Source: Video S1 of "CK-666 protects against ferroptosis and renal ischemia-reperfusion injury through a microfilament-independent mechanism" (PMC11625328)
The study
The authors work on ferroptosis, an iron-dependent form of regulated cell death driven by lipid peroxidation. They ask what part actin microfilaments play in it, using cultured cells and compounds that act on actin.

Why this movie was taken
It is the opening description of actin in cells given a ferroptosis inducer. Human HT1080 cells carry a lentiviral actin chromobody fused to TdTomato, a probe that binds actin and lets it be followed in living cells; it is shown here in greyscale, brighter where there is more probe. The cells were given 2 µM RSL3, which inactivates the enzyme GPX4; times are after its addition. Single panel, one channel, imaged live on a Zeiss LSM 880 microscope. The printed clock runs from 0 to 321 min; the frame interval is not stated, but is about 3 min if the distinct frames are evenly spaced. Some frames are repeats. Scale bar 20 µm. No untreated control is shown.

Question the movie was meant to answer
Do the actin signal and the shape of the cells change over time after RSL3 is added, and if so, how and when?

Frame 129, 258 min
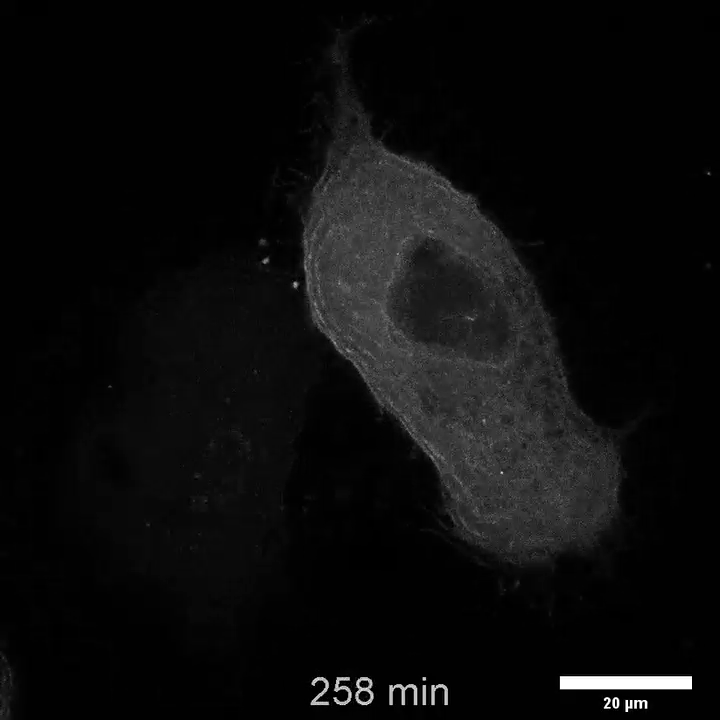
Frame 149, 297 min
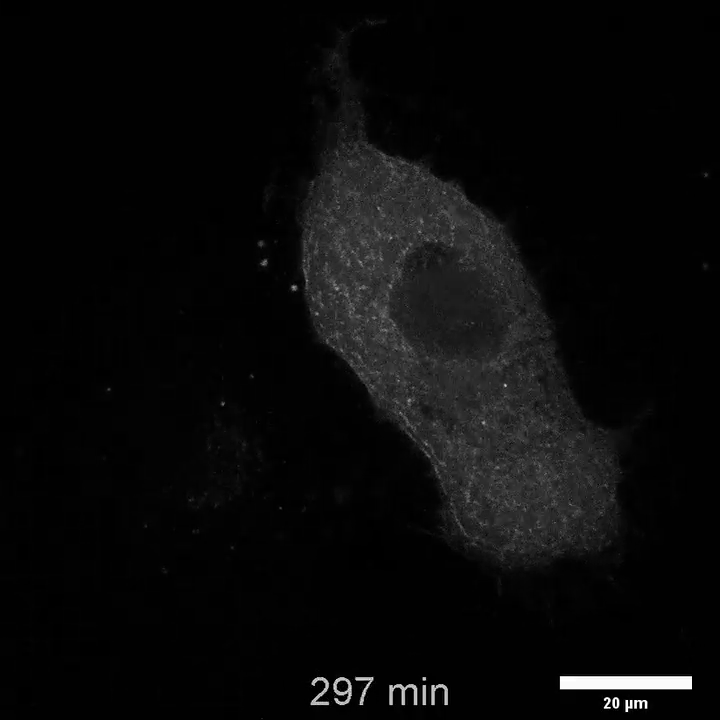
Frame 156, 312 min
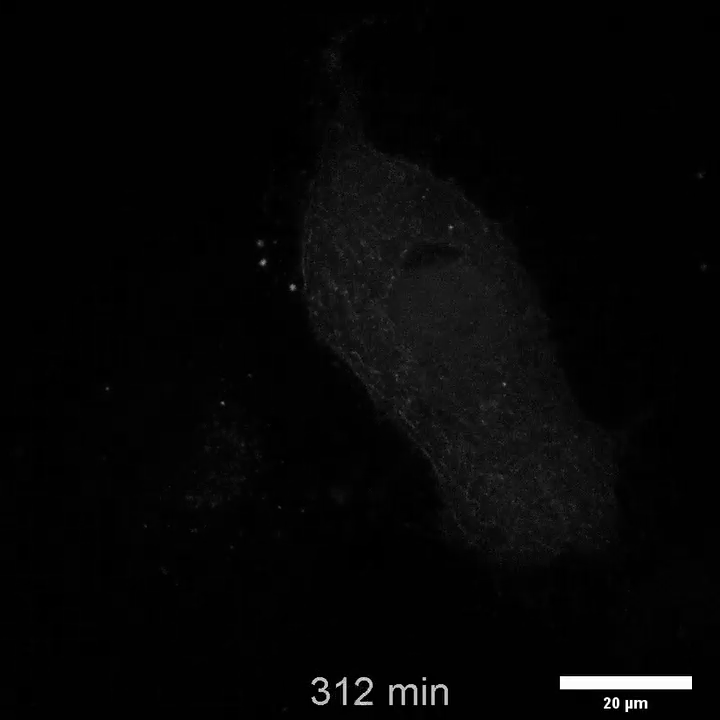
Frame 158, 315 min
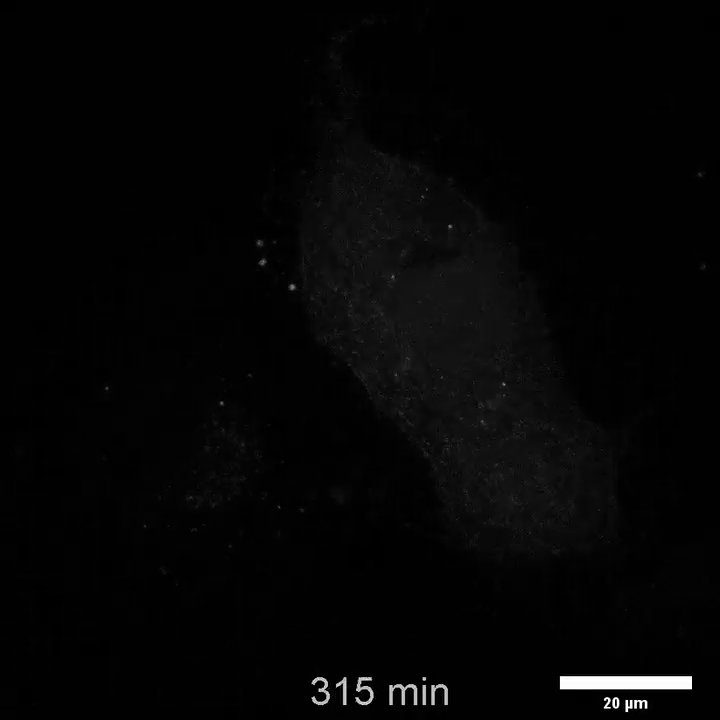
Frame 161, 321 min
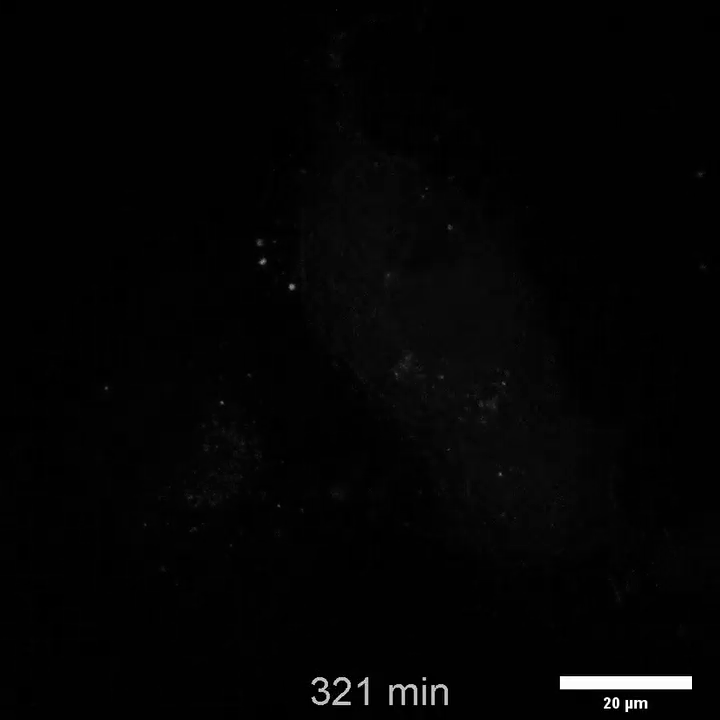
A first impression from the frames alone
Before leaking, the right-hand cell's actin first turns smooth and then refills with dense specks. Seen: marginal lines disappear and the cytoplasm is nearly even at 276-282 min; by 294-300 min many short specks fill it, and leakage begins at about 300-303 min. Inference: filaments may disassemble and then reassemble inside the cell in a late burst, possibly driven by calcium, ATP loss or actin on damaged organelles or repair sites. A two-step change is not simple progressive depolymerisation. The left-hand cell also looks smooth at 246 min and shows fine specks and faint lines at 252 min just before it leaks, so a weaker version may occur there.

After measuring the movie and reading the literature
Dying cell's actin probe re-clusters before it leaks
In one of two cells dying by ferroptosis, the actin signal first became nearly featureless and then, within about 6 to 9 minutes, gathered into many short fixed specks and back along the cell edge, shortly before the cell began to lose its contents.

What cannot be settled comes first. One movie, two dying cells, one actin probe: no second marker, sensor, inhibitor, control or z-planes. The one repeat test available, the left-hand cell, came out negative. The event is clear in 1 of 2 cells.

In the right-hand cell the reader's description holds. From about 250 min its rim and fine texture fade; by 279-288 min the cytoplasm is nearly even, though faint fixed structure remains. Specks appear across the cytoplasm, first detectable at 288 min and obvious at 291-294 min, sparing the nucleus. Texture goes from 2.7 at 285 to 4.8 at 294 min, and 20 of 23 tiles show a sustained rise.

The main trap is that losing soluble probe would make bound probe stand out even if nothing assembled. That fails in this cell. After drift correction, speck sites brighten from 59.9 at 285 to 68.9 at 291 min while the mean falls only from 53.8 to 53.0; places between specks darken. Choosing the specks at another time gives the same result, and pixels chosen in a smooth frame do not brighten. Clear leakage starts at 297-300 min. The pattern is then fixed and survives into leakage (correlation 0.75 at 306 min).

Focus is the second trap. The video is a maximum projection, a small lateral drift coincides with onset, and the cell outline sharpens too. However, static landmarks keep their brightness and size, and fibres outside the cell do not sharpen. A truncated stack is not excluded.

The rim returns with the specks (ratio 1.15 to 1.45). That argues against a classical calcium-mediated reset, in which the cortex is lost as internal actin forms and both reverse within two minutes. A calcium trigger remains possible but untested. Aggregated or bundled actin is the main rival, about one in five.

In the left cell, selected pixels only dim, and 5 of 23 tiles rise after leakage has begun; unmasking is enough.

The source paper mentions only dynamic changes ending in leakage, and Fig. 1A ends at 264 min. The nearest study, same cells and RSL3 dose, reports an early cytoplasmic increase followed by disassembly. Ten searches of openly licensed papers found no late second phase, but that study's figures could not be viewed.

Judgement: real redistribution in this cell (0.93); reassembly of actin is the likeliest reading (0.55); cause unknown. A lead to test in many cells aligned to leakage, not an established stage of ferroptosis.

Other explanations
1. Unmasking: diffuse probe leaks and reveals structures already there. Against, right cell: speck pixels brighten 15% to 291 min while the mean falls only 1.5%, and the earlier pattern correlates only 0.20-0.30 with the later one. About 0.04 there. For the left cell it is sufficient: its selected pixels only dim, less than their surroundings.

2. Focus or axial drift. The video is a maximum projection. For: outline sharpness rises with the specks and a 2 px lateral shift coincides. Against: landmarks and outside fibres do not sharpen or brighten. Stack limits are unknown and the landmarks may all lie low. About 0.06.

3. Compression noise or selection of bright pixels. Against: five successive distinct frames, 20 of 23 tiles, two selection times and a flat negative control. About 0.01.

4. Aggregation of probe or damaged actin, or rigor-like bundling of residual filaments after ATP loss. For: immobile, late, irregular. Against: specks fade with the diffuse probe; rim returns too. About 0.22.

5. Probe on organelles, or exclusion by swelling vacuoles. For: signal between specks darkens. Against: positive skew and absolute gain at specks. About 0.1.

6. Classical calcium-mediated actin reset: predicts cortex loss with internal assembly and reversal within two minutes. Here the cortex fades over about 30 min and returns with the specks, which last over 10 min. The classical form is unlikely; a calcium trigger is not excluded.

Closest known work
Nearest, PMC12727941 (opened): HT-1080, 2 µM RSL3, nuclear actin chromobody, SiR-actin and actin antibody. Same: cells, inducer, dose, live actin probe, cytoplasmic F-actin that increases early and then disassembles. Differs: nuclear bundles from about 90 min that vanish with nuclear and membrane rupture. What is left as new: a second, cytoplasmic and cortical phase after disassembly and just before leakage, in 1 of 2 cells. Its figures and movies could not be viewed, so such a phase might be visible there.

PMC8167089 (opened): RSL3-induced Ca2+ rise before rounding and breakdown, nanometre pores, CHMP4B puncta. A possible trigger; the passages read include no actin imaging.

PMC5140269 (opened): Ca2+-driven INF2-dependent actin assembly on the ER with cortex loss, reversed within minutes. Similar in being a global cytoplasmic burst; differs in cortex behaviour, duration and context.

PMC12550048 (opened in passages): actin around mitochondria within 2 min of depolarisation, Arp2/3-dependent, and a second wave 1-2 h later. Possible analogue; not ferroptosis.

PMC13042784, PMC10657445, PMC10987646: search openings only; ERM proteins and F-actin, and NINJ1 rupture, in ferroptosis.

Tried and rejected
Unmasking, refocus, compression noise, pixel-selection bias and laser or display change were tested for the right cell and are disfavoured. Repetition in the left cell was tested with the same measure and not supported (5 of 23 tiles; no brightening). Corrections: a first nuclear mask was too large and was replaced; the clock count in a check ran 6 min late and was fixed; the uncorrected speck gain of 23% becomes 20% after drift correction. The dip and recovery of outline sharpness first looked like focus; outside fibres did not follow it, so it is read as loss and return of rim signal. Local-texture maps gave no clear wave: tile onsets are mostly 291 min, with two at 288. Smoothing of the right cell begins about when the left cell bursts (252-258 min); n = 1, not interpreted.

